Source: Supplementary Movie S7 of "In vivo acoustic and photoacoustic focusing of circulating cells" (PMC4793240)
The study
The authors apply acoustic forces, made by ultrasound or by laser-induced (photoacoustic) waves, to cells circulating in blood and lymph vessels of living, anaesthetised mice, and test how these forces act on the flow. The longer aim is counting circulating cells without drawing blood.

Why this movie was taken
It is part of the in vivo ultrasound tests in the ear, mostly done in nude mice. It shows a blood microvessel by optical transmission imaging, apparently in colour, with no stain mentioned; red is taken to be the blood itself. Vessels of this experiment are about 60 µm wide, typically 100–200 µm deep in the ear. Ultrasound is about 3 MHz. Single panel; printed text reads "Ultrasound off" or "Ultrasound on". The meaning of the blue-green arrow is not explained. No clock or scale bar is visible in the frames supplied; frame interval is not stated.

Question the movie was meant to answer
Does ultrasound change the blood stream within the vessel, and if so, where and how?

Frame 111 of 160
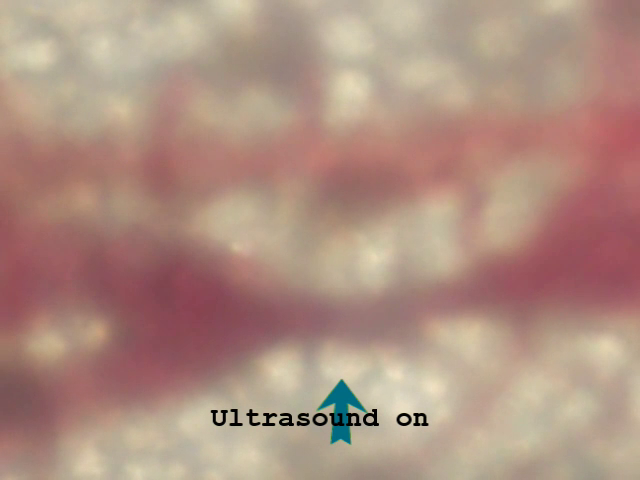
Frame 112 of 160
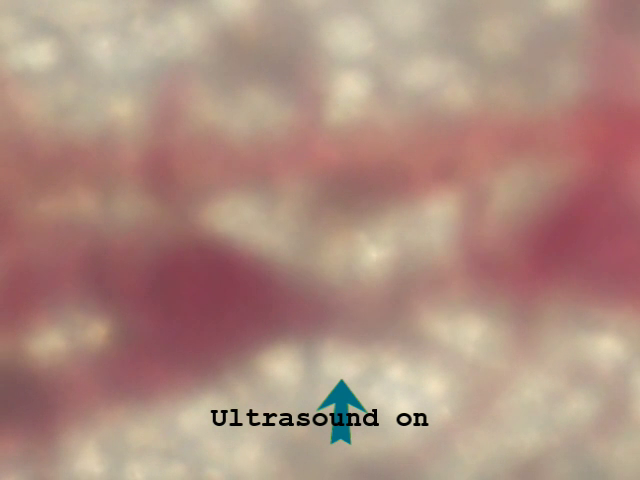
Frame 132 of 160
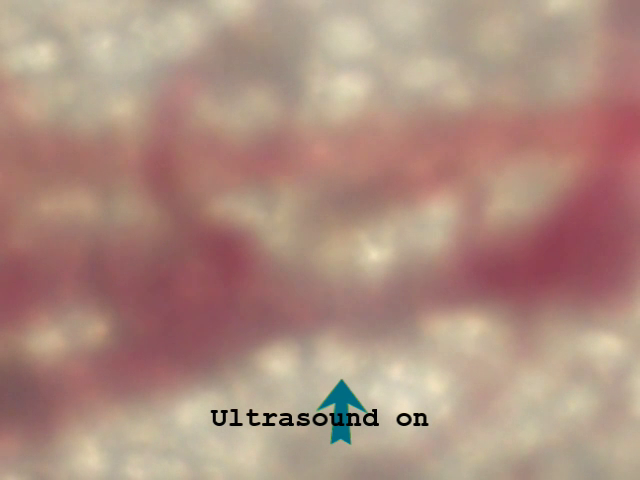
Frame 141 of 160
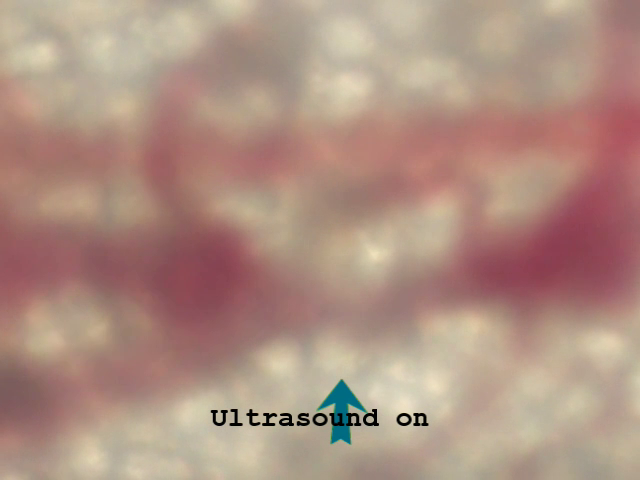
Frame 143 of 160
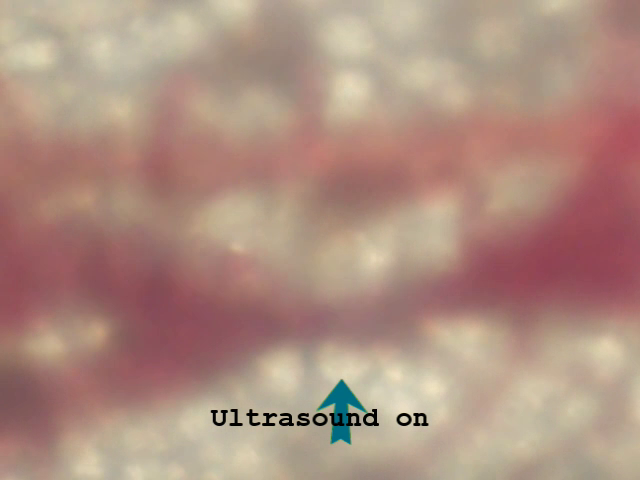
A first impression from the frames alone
Dense blood relocates to a curved tributary's mouth and condenses into a compact rounded mass beside a cleared zone. Frames: at 112 this flank is a broad dense taper pointing at the arrow. By 128-132 the densest blood lies where the curved vessel joins, and that vessel is more distinct. By 141 a compact mass sits there with paler trunk around it. The change is gradual within one clip. Inference: it could be an acoustically trapped red-cell cluster, or red-cell-rich inflow from the curved vessel entering a slow, plasma-rich trunk without mixing. The second reading would mean the network reroutes blood around an obstructed segment. The mass is not denser than baseline, so aggregation is unproven.

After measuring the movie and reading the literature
Red patch at vein mouth is mostly leftover
In one clip of a mouse ear vein narrowed under ultrasound, red blood comes to lie where a small side vessel enters, but the rounded patch seen at the end is not denser than before and stands out mainly because the blood around it turns paler.

The tests that would decide the cause could not be run. The movie has no sound-off footage after the mass, no resolvable cells and no record of transducer position. This is one event in one movie.

What is seen: between frames 112 and 130 red blood comes to lie on the flank where a small curved vessel enters the vein. Redness there rises from 0.133 to 0.223, far beyond the scatter with sound off, and a second colour index agrees. Tissue is nearly still and equally sharp, and the stretch has no internal splice. The mouth was redder still before sound, at 0.299, so this is partial refilling compared with other sound-on frames.

Condensation is not supported. Peak redness goes from 0.321 to 0.292 and total red in the trunk box falls by 35%. The rounded outline emerges after about frame 135, as the surrounding trunk pales. One measurement leans the other way: the peak recovers slightly over the last frames in both indices, without regaining its frame-112 value.

Apparent return of the taper at 143 is replayed footage: 143-150 copy 88-95, and 151-158 copy 112-119.

Why it happens is untested. Redistribution of red cells describes the pattern best. A drifting acoustic field that pushes the stream to one wall, as the paper describes, could produce much of it; an acoustic cluster is less likely because nothing becomes denser than at the start. Inflow from the curved vessel is not established: its own gain is about 9%, had begun before frame 112, and tracks the mouth weakly from frame to frame (r=0.24-0.30). In its favour, the arch's opposite limb fades as the mouth reddens.

Other movies mostly speak against a general rule. A compact mass appears in 0 of 3. Side-vessel darkening appears in 1 of 3: S10, with a laser, 0.152 to 0.263. In S8, the only other ultrasound movie opened, three side vessels do not gain although the trunk gap clears. In S9 the side vessel is unchanged.

The source figures and supplements opened do not show this pattern. Rerouting through small venules near a blocked vein is known (PMC11021487). What remains new is a single, unexplained local pattern. Labelled cells filmed in both limbs while switching the sound would decide it.

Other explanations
These concern cause and partly overlap with the description above. (a) Acoustically trapped cluster, about 15%. For: sound labelled on, node accumulation shown in vitro (Fig. S7), small late recovery of the peak. Against: peak and total are below frame 112, the patch moves; not testable by release. (b) Stream pushed toward one wall by a small field shift (Fig. 4b), about 30%. For: the paper says tiny resonator shifts do this and the focused stream can drift; upper left band persists. Against: no direct test; fading of the far arch limb is not obviously explained. (c) Vasomotion, mechanical pressure or ordinary fluctuation under sound, about 20%. For: no later sound-off control; the view differs across the cut. Against: tissue is still in 112-141 and the off clip is steady (SD 0.003 or less). (d) Focus, drift, splice or compression making the redness change, below 5%. The compact look is partly a contrast effect.

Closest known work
PMC4793240 (source, opened): same recording; focusing, wall displacement and stopping, not this local change. PMC11021487 (opened, passages; nearest for rerouting): laser ablation in mouse skin, veins quickly reroute through small existing venules. Same: redistribution near an obstructed vein. Differs: permanent block, larger network. Left as new: only a single unexplained redness pattern at one side-vessel mouth under ultrasound. Search openings only: PMC7571285 (red-cell partitioning in artificial networks), PMC8956268 (microbubbles trapped in zebrafish). No close match in 5 searches.

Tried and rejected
Cell motion by kymograph and lagged correlation: nothing coherent, and no positive control for motion, so not evidence of stasis. Travelling clearing front: first drop at 136 far left, 137 near the mouth, 138-139 between, so not a clean front. Off-clip looping: none found. Release at 143: replayed footage. Mouth fed by curved limb: frame changes weakly related, r=0.24-0.30. S8: gap falls 0.101 to 0.004, so the measure works there, but three side vessels do not gain (0.008 to 0.005, 0.060 to 0.057, 0.048 to 0.043). S9: trunk falls 0.233 to about 0.14 under laser while the small side vessel stays 0.08-0.09. S10: tributary 0.152 (SD 0.014) off to 0.263 on, but many frames are held pairs, the last are frozen, and no off period follows.

